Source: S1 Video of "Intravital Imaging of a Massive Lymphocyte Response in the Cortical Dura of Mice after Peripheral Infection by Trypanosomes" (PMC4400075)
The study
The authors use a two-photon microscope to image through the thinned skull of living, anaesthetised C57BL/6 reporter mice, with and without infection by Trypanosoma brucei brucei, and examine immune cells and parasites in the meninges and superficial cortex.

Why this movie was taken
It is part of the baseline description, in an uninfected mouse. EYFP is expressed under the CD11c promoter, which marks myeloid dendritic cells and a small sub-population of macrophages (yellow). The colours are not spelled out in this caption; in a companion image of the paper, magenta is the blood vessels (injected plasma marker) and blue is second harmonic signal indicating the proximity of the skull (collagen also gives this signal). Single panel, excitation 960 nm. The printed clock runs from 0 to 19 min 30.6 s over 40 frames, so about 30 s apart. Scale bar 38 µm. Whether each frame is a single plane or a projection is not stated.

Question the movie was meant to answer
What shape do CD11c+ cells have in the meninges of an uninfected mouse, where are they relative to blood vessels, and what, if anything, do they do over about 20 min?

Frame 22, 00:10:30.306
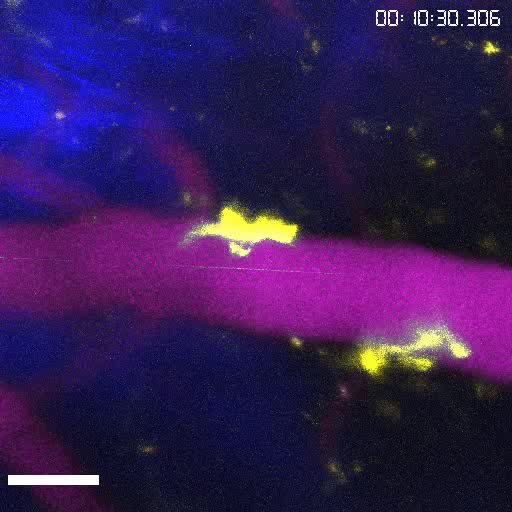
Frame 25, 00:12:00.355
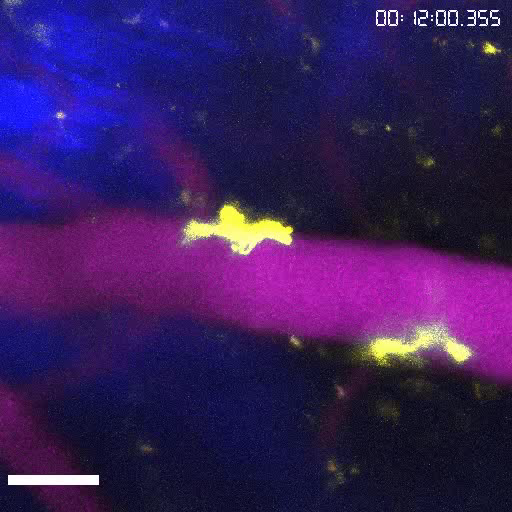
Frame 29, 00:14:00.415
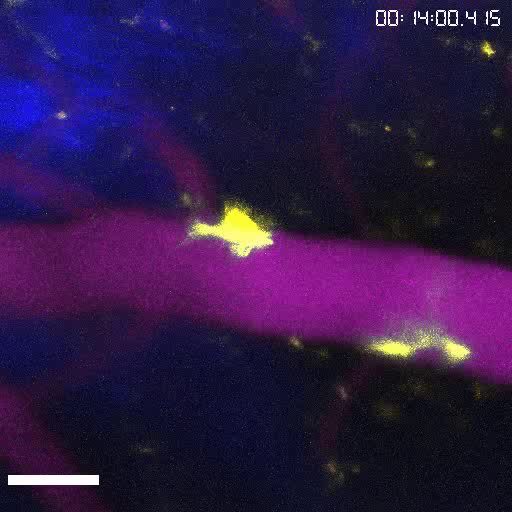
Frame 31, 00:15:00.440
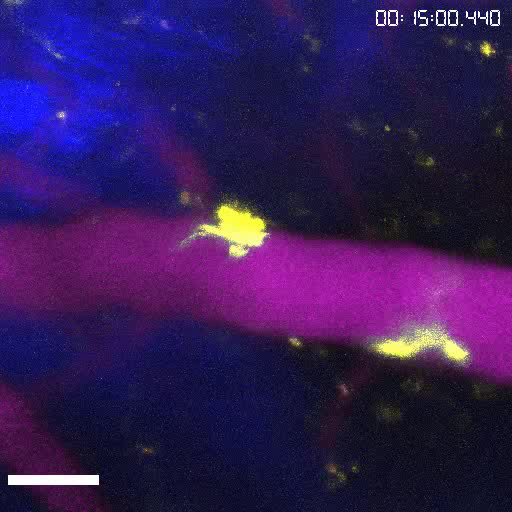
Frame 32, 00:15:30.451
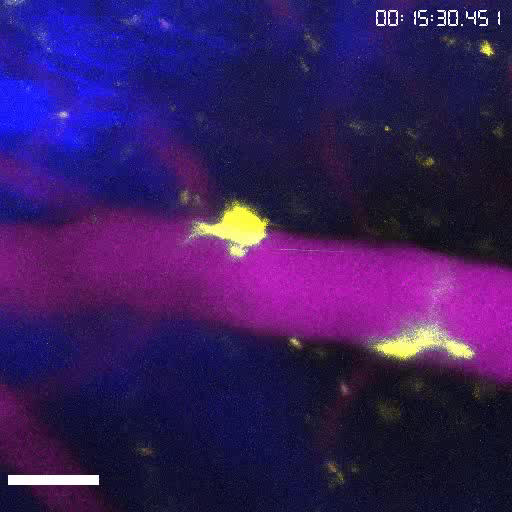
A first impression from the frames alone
A CD11c+ process spans a vessel about 40 µm wide and ends in a bright foot on the opposite wall. Seen: a short spur over the vessel at 10:00, a haze from 11:30, a streak most of the way across by 13:00, and a sharper strand with a brighter tip at 18:30. A compact bright spot sits on the opposite wall by 19:30, where none was visible earlier. Established: perivascular myeloid cells can extend along vessels, and some tissue-resident immune cells elsewhere send processes into the lumen. Inference: the dim middle with a bright end fits an arch over the outer wall that leaves and re-enters focus. This would let one cell contact much of a vessel's circumference. The frames do not exclude a luminal route or a separate cell at the foot.

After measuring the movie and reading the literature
Immune cell arm grows across a brain-lining vessel
In the brain's outer coverings of one healthy living mouse, one immune cell beside a blood vessel grew a faint arm across the vessel's roughly 42-micrometre width in about nine minutes, ending in a bright tip at the other edge; the arm probably ran along the outside of the wall, but depth was not recorded.

This rests on one crossing by one of the two large CD11c+ cells in one uninfected mouse. The test that would settle the route, depth, cannot be run on this movie.

The event itself is seen. The field does not drift and the vessel is 41-44 µm wide. A lobe of the lower cell moves over the vessel from about 8 min. A dim strand then advances from it: its front is 11.7 µm along the path at 10:30, 23.8 µm at 13:00, 30.1 µm at 18:00 and reaches the far edge by 19:00-19:30. It is not a smooth advance: the front falls back by a few micrometres at frames 23, 31-33 and 36, and its brightness varies, so small focus changes may contribute. Glare is unlikely, because the same rows were dark beside an equally bright body. The foot region rises from 57 at 18:00 to 253 at 19:00, with nothing bright just outside the wall, and the foot is joined to the strand when it appears. I therefore read strand and foot as one process of the lower cell. The body meanwhile shifts about 20 µm and becomes smaller in projection, so this may be a cell starting to relocate. The foot is followed for only three frames.

The route is inferred. The display takes the maximum of each colour, so blue reports plasma marker under yellow. The marker does not fall under the strand (0.0 ± 1.8 of about 170; 3-SD limit about 1.7%). As a control I opened S2: stationary intravascular cells there are obvious dark holes, the one clean automatic detection 29% deep, as is the T cell in Fig 9B. Luminal protrusions in skin also flap, whereas this strand keeps its base. These favour a path outside the wall, consistent with Fig 2D. Against certainty: S2 is another mouse and recording mode, S1 may be a projection, and slight bleed could hide a 1-2% dip. A luminal bridge stays possible. Contact with much of the circumference, adhesion and function are untested.

The paper says of this movie that the cells constantly extend and retract processes and does not describe the crossing in the passages read. The nearest independent work is dermal perivascular macrophages that embrace vessels and enter the lumen; mast cells reach into tracheal vessels. What is left as new is the full span across a large meningeal vessel, once. Neither other movie opened can test repetition. I score it as a clear example of a known behaviour.

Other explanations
1. Luminal bridge (about 12%). For: it lies over the lumen in XY; luminal protrusions exist in skin and trachea; depth unknown. Against: no marker dip at a limit of about 1.7%, while intravascular cells in S2 are plainly dark; stable base for 8-9 min. Not excluded.
2. Leading edge of a cell relocating over the outer wall rather than a stable foot (a variant of the abluminal route, about half its weight). For: body shift of about 20 µm, area falling. The movie ends 1 min after the foot appears, so it cannot be separated.
3. Foot is a second or blood-borne CD11c+ cell (about 5%). For: it brightens within about 1 min; rounded CD11c+ cells roll in vessels (Fig 9E-G). Against: 3.5-6.3 µm wide, joined to the strand when first seen, nothing bright outside the wall. Photobleaching or a second colour would be needed; not available.
4. Glare, bleed-through or focus drift (about 3%). Against: drift 0.1 px or less, vessel edge width and puncta steady, the curved advancing strand has no marker counterpart, the same rows dark earlier beside an equally bright body. For: strand brightness flickers and the front retreats at times, so small focus changes may shape its apparent length.

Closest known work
PMC4400075 (opened): the source; same movie, general process extension and retraction; crossing not described.
PMC4961461 (opened, passages): nearest independent result. Steady-state dermal perivascular macrophages embrace vessels from outside and push protrusions through endothelial junctions into the lumen, where they flap and exclude tracer. Differs: skin microvessels, CD11c- cells, luminal access proved.
PMC4366375 (opened, passages): tracheal mast cells protrude into vessels; DC dendrites extend and retract over minutes without entering the airway lumen.
PMC5595162 (opened, passages): protocol paper on the same preparation; rapid extension and retraction of DC dendrites; no crossing in the passages read.
PMC13171100 (opened, passages): Ca2+ in dural perivascular macrophages; no crossing in the passages read.
Left as new: one CD11c+ process spanning about 42 µm from one edge of a meningeal vessel to the other within minutes. Ten searches gave no title or abstract describing that; open-access only, so absence is weak.

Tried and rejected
Additive blending of yellow on magenta: rejected by calibration.
Marker dip as a decisive luminal test: no dip, but the positive control is from another movie, so supportive only.
Marker dips inside S1's vessel as its own control: the lowest smoothed residuals fall from -21 in frame 1 to about -8 late, a slow trend that I cannot explain; not usable as single-cell holes.
S2 dip detector: 6 hits, only 1 clean; the darkest round cell fell outside the mask, so no population figure.
Threshold tip tracking: contaminated by specks above the wall; replaced by the path front.
Strand dip at frames 29-30: global dimming.
S13 as a replicate: no vessel channel. A check failed (wrong folder name).

